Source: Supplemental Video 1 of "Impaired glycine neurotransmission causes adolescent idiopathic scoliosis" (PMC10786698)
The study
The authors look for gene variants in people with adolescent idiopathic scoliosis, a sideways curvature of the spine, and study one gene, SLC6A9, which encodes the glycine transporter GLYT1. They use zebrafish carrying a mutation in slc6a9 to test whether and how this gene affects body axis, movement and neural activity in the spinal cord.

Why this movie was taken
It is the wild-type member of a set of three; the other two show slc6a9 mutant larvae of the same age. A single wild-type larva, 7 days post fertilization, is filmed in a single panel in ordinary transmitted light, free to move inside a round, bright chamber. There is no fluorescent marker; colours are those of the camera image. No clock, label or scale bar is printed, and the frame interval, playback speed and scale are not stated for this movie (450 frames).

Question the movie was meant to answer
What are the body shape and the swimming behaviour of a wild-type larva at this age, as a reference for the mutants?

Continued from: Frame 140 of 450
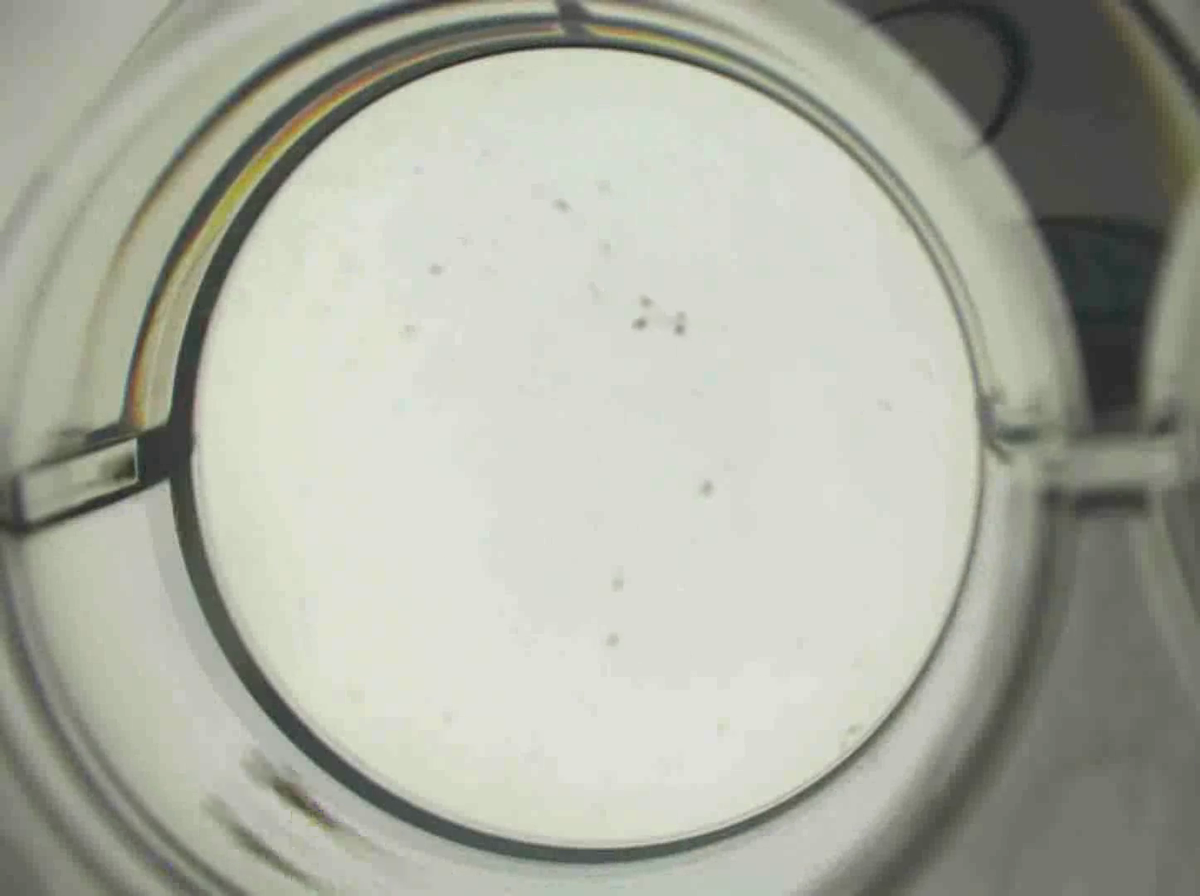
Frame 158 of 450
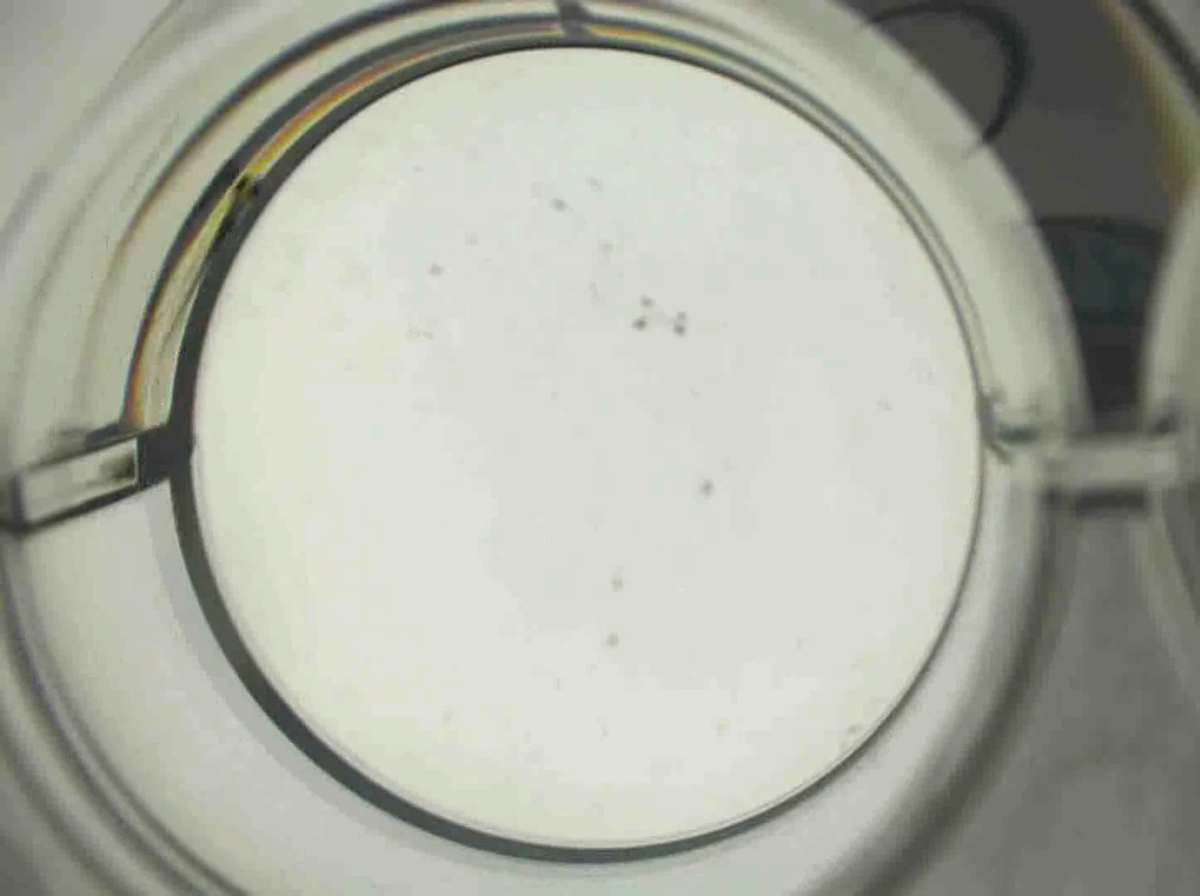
The spinal circuit completes one bout and drives about five more, carrying the larva past the fitting and along the wall in the same direction. Most surges cover about half a body length. One, as the fish slowly nears the fitting, covers only about a fifth, and the one that passes the fitting covers about a whole body length. The larva stops almost completely between them, for one to three frames. Such different distances from similar rests suggest that the strength of each bout, not only its timing, is set by descending drive.

The heading turns by roughly 75 to 80 degrees, least during the weak surge and most during the long ones, about as much as the wall's curve requires for each distance. This tempers my earlier case for turns built into bouts: turning during surges but not rests is also what simple wall-following would produce.

Before the fitting, the sharply imaged trunk and tail are nearly straight, with both eyes upward; the bowed companion is its reflection. The wall now hides posture.

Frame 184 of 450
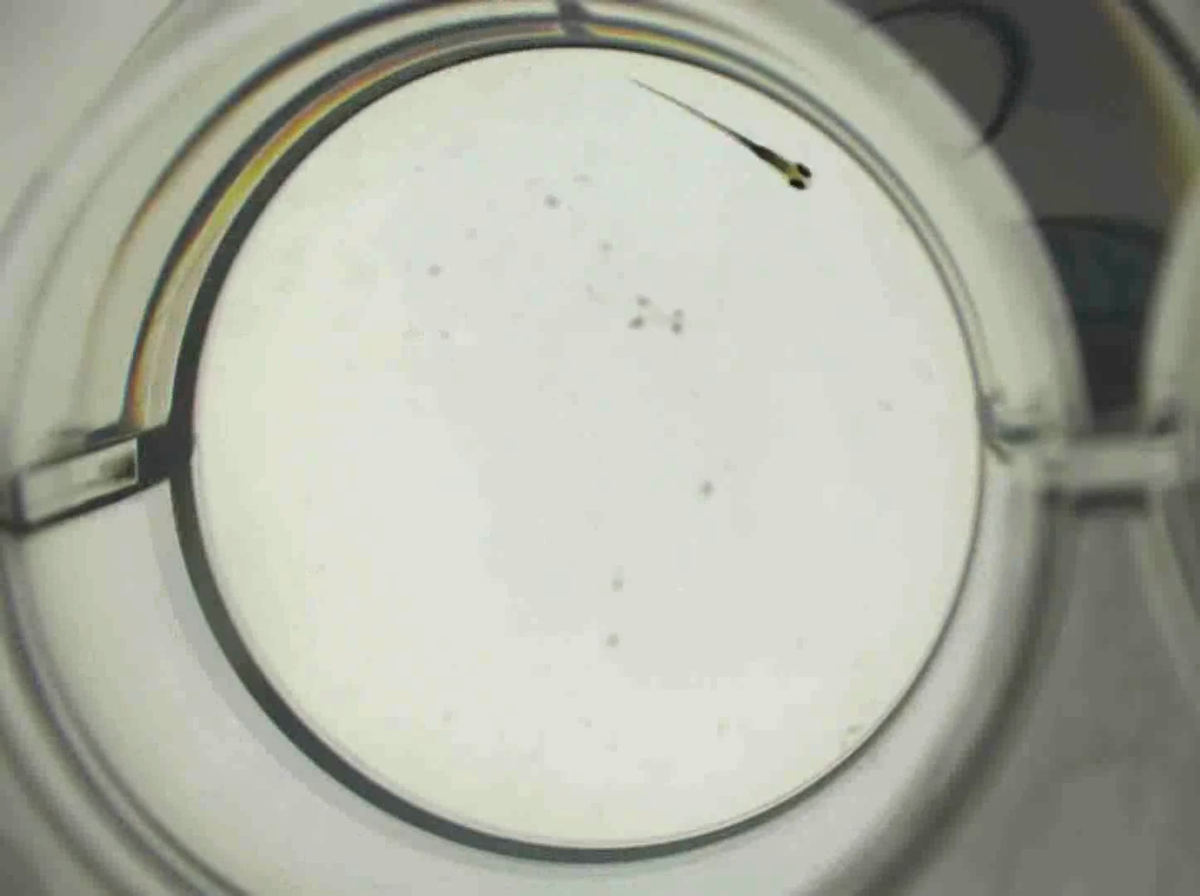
The spinal circuit drives two more bouts, of about 0.65 and half a body length, then falls silent for about eight frames, the longest rest so far. The larva holds still against the wall, as expected when motor neuron drive stops and drag absorbs the glide. Its outline then smears as it starts again, and three surges of roughly half to 0.7 body length, with only brief slowing between them, carry it out of the wall's cover. A long silence therefore gives way to closely spaced bouts without any visible weakness.

The heading turns roughly 15 degrees over the last advance, again about what following the wall requires. Here, however, the head appears separated from the wall by about a quarter of a body length. If the oblique view is not exaggerating that gap, passive deflection is less likely, and slightly unequal left-right contraction, probably guided by vision or water flow, becomes more plausible.

The unobstructed view shows a straight trunk and tail with both eyes upward, so wild-type axis and balance hold just after vigorous swimming.

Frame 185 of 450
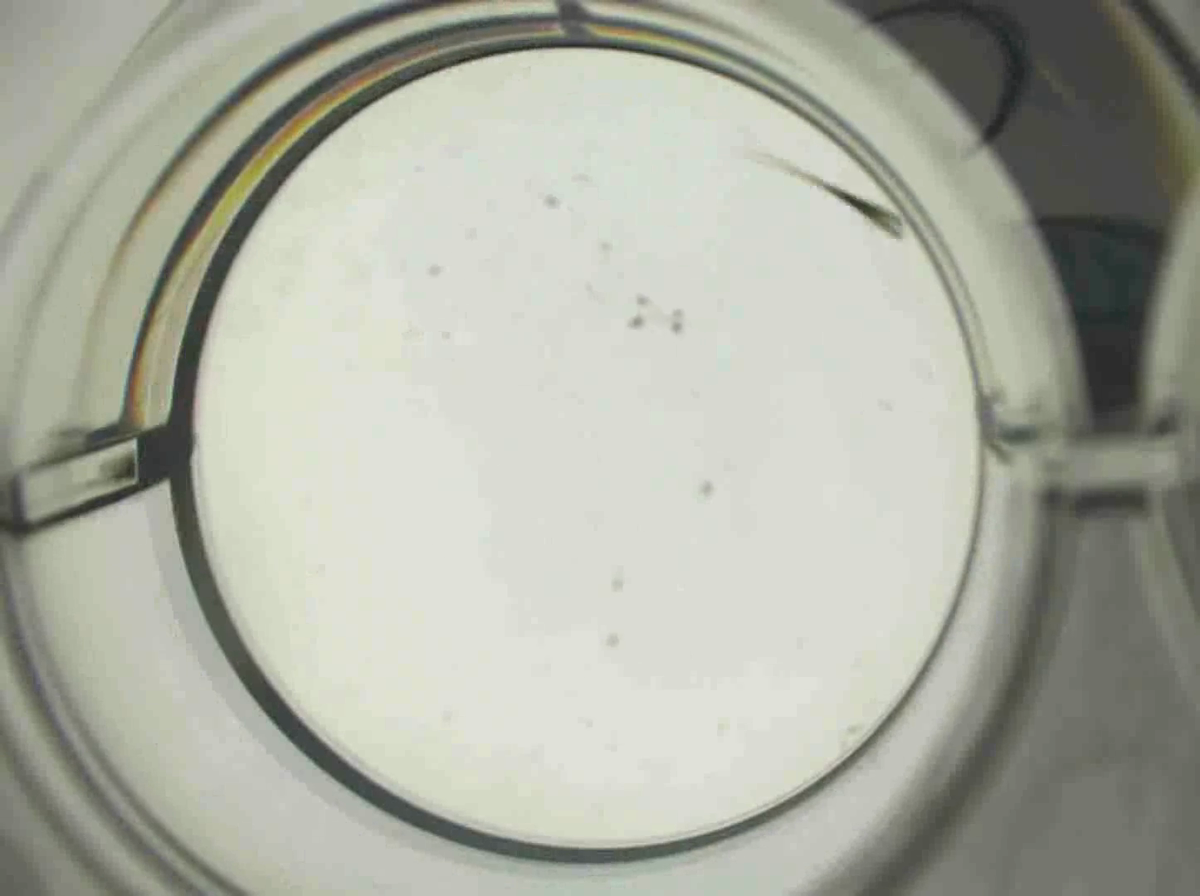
The spinal circuit drives another burst of propulsion straight after the last advance: within a single frame the larva moves forward about half a body length. Its head smears along the direction of travel, so the swim is still under way. The end of the tail blurs and broadens and the trunk-tail line bows slightly toward open water. This may be a tail beat caught mid-swing, with muscle on that side contracting, but one frame cannot show the alternation that crossed glycinergic inhibition would enforce. The straight axis one frame earlier marks this as a passing bend, not a fixed curve.

The heading barely changes while the wall curves across its path, so the gap I noted closes and the snout arrives at or near the wall obliquely. This weakens my last note's case for active steering away from the wall; wall-following probably includes near-straight swims corrected at or close to contact, by touch, vision or passive deflection.

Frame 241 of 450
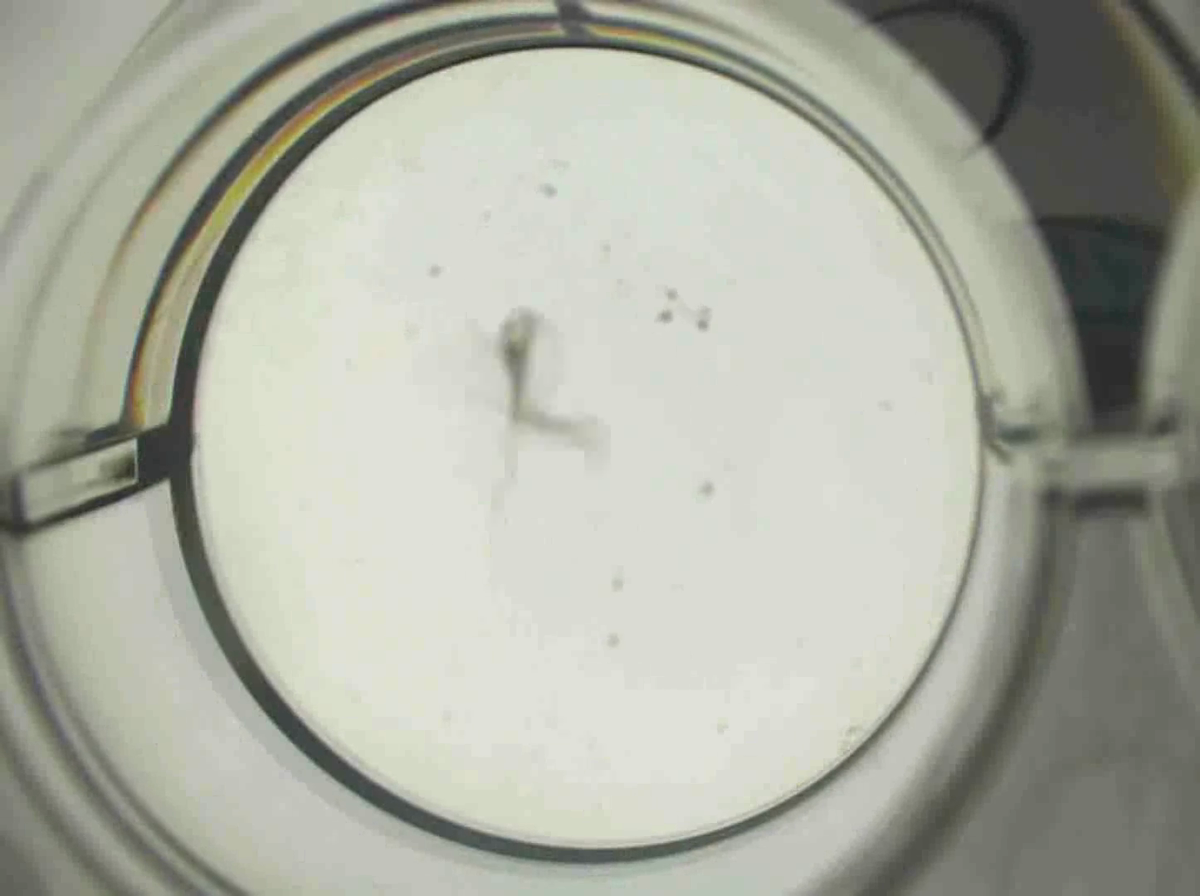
The spinal circuit now carries the larva off the wall and across open water, still one bout at a time. The larva first works along the wall in short surges with brief rests and ends several of them nose-first against it. Once it turns slightly toward the wall, then swings roughly 65 degrees to the right and swims on. Farther along it turns right, partly back to the left, and then about 75 degrees right within one frame, which takes it away from the wall. It crosses toward the middle in two bouts of about 0.6 body length or more, with a pause between them. What prompted the departure is not visible.

In the current frame the tail angles about 70 degrees to the right of the trunk, the clearest bend so far. With no wall beside it, active contraction of right-side muscle is the likely cause, probably while crossed glycinergic inhibition quiets the left. A routine turn or strong tail beat both fit; an escape is possible, but no stimulus is seen. A fainter, straighter tail trace suggests several positions blended in one exposure, so the exact angle is uncertain. The straight body in open water just beforehand, with both eyes upward, makes this a transient bend rather than a spinal curve.

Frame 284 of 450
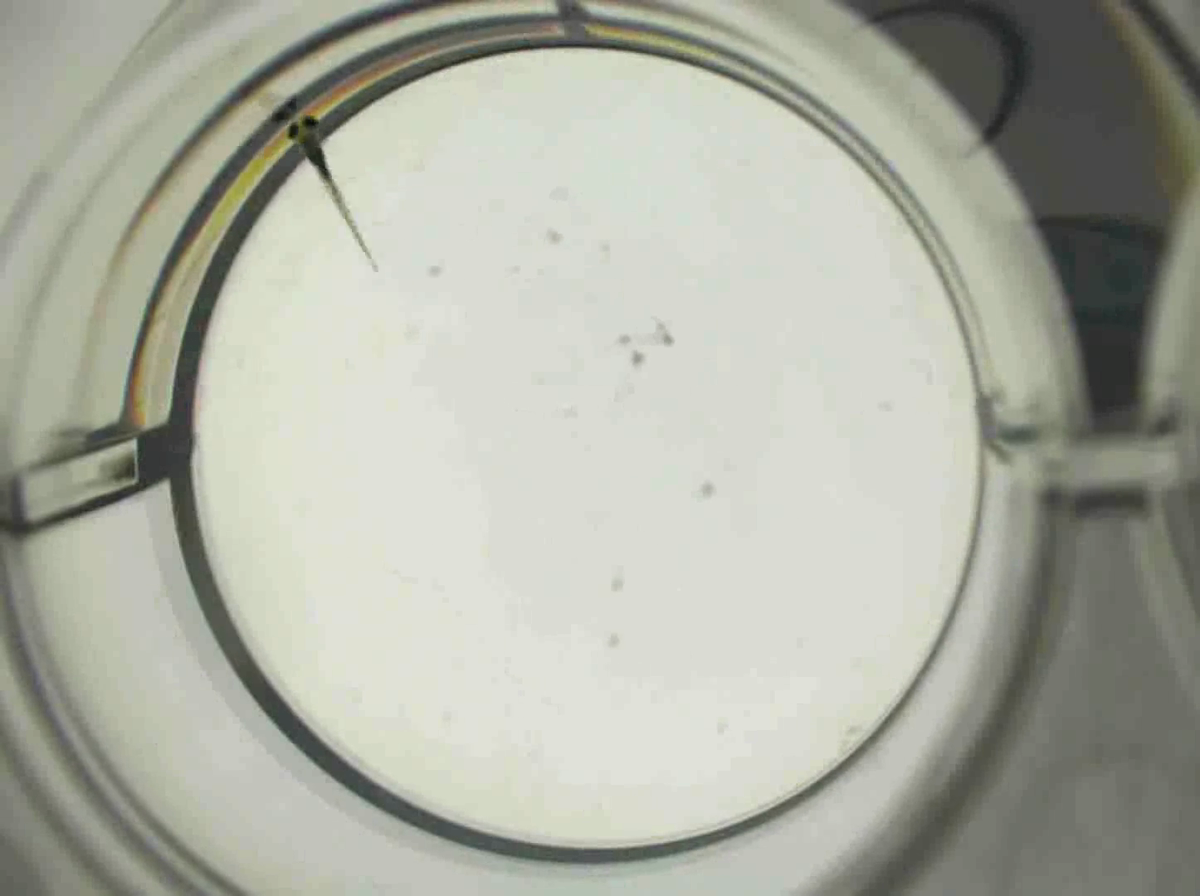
The spinal circuit turns the bend of the last note into one of the strongest swims so far. One frame later the larva points about 90 degrees farther right, nearly two body lengths away, still in open water and straight again. The bend was therefore probably a strong right-side contraction starting a turn; the path between is blurred away, and an escape remains possible. Nearby floating particles drift and rotate from this moment, probably stirred by the tail.

At the wall the larva turns about 90 degrees left and follows it in the direction opposite to before, in bouts of about 0.3 to 0.8 body length separated by clear rests, two of them lasting about five frames.

It then meets the wall obliquely and turns right by roughly 75 degrees in all, past perpendicular, while its head moves slightly back along the wall. This comes mainly in two sudden steps of about 20 and 45 degrees, with the fish almost still before and between them. Passive deflection should have favoured continued travel, so this turn was probably active, made by brief one-sided contractions starting from rest. The trunk and tail are nearly straight at these rests, with both eyes upward, so no bend persists.

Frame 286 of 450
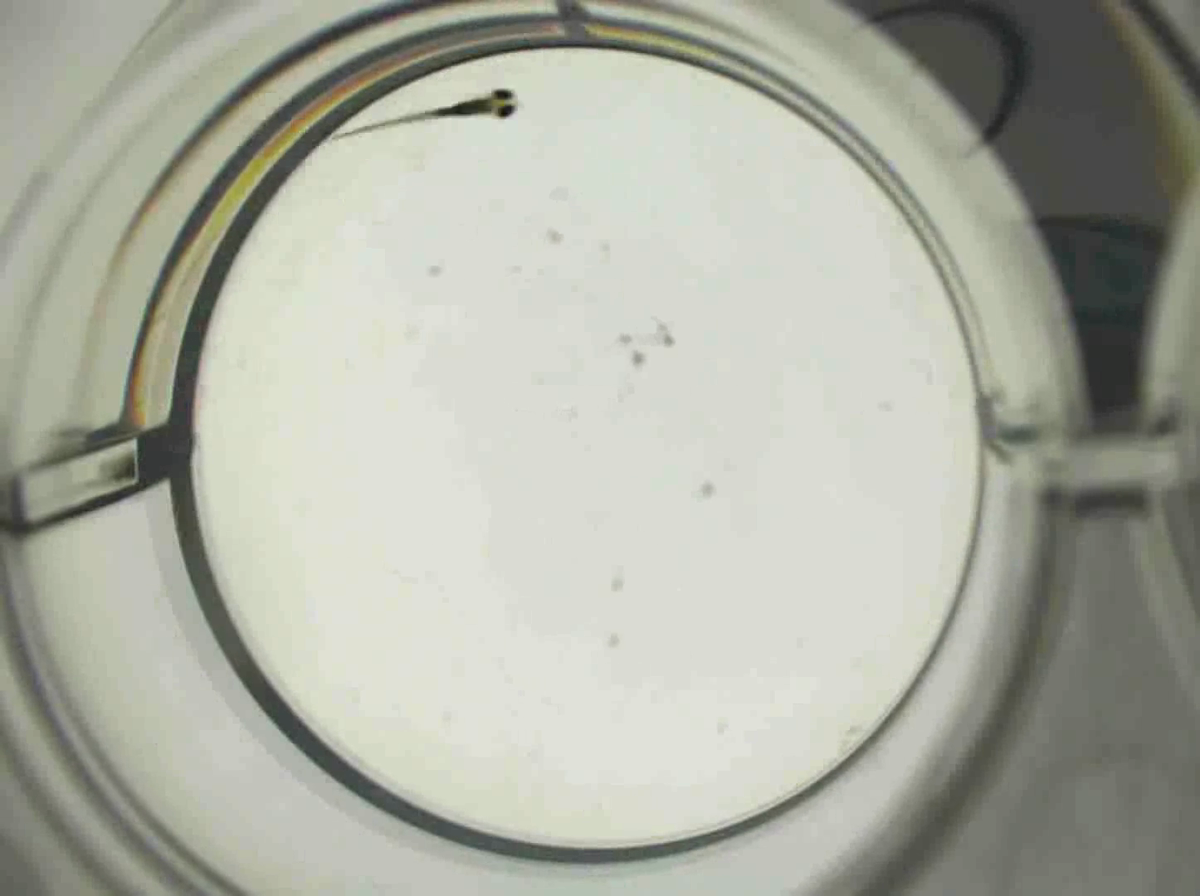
The spinal circuit now makes a large rightward turn, then drives the larva forward, completing a reversal along the wall. From nearly head-on to the wall, the heading swings roughly 105 degrees within two frames, most of it in the first, when fast motion smears the whole body. It changes only slightly afterward, while the head moves on by roughly a third of a body length. This order suggests one strong right-side contraction, with crossed glycinergic inhibition probably quieting the left, followed by alternating beats; the bend itself is lost in the blur.

Passive sliding is unlikely to turn a nearly perpendicular fish this far and fast, so the case for active turning strengthens. Snout contact may have triggered it through touch pathways, and a touch-evoked escape cannot be excluded. The body is sharp again, close to parallel with the nearby wall, its trunk and tail almost straight and both eyes upward: wild-type axis and balance recover within a frame of violent movement.

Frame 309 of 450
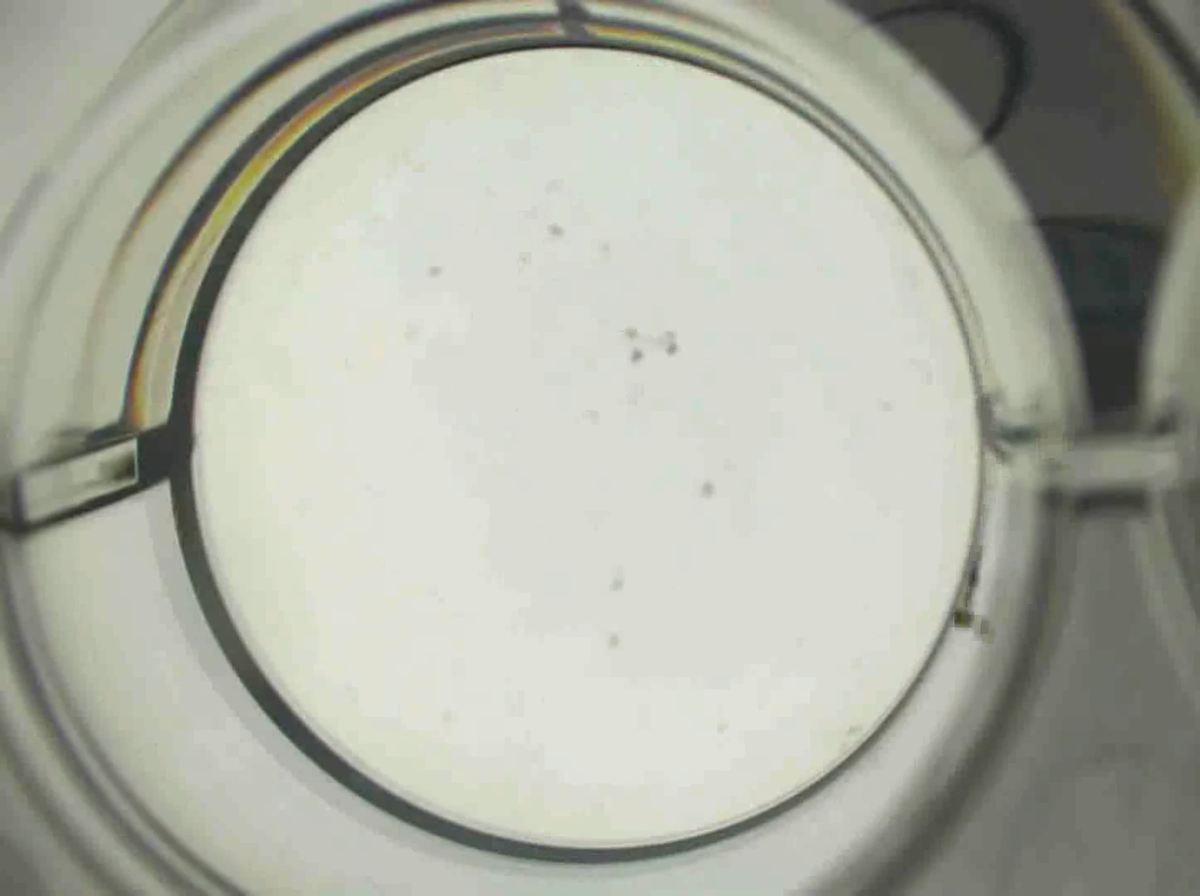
The spinal circuit follows the rightward reversal with a series of forward bouts: the larva keeps its new direction along the wall, covering roughly a third of the circumference, and passes the fitting. It makes six surges, the first two about half and a third of a body length and the rest roughly 0.65 to one. After each it slows sharply or stops for one to three frames. Descending drive therefore probably restarts the rhythm after every pause, and individual tail beats remain unresolved. The quick return to ordinary bouts also shows that the violent turn left no visible period of weakness or uncoordinated swimming.

The larva first swims straight with its heading almost unchanged, so the curving wall meets it obliquely. It then swings roughly 50 degrees rightward within two frames, during a single bout that begins near contact. This supports straight swims corrected at the wall, through touch, vision or passive deflection. The trunk and tail are nearly straight beforehand, with only a slight head-to-trunk angle as the correction begins; the wall now obscures posture.

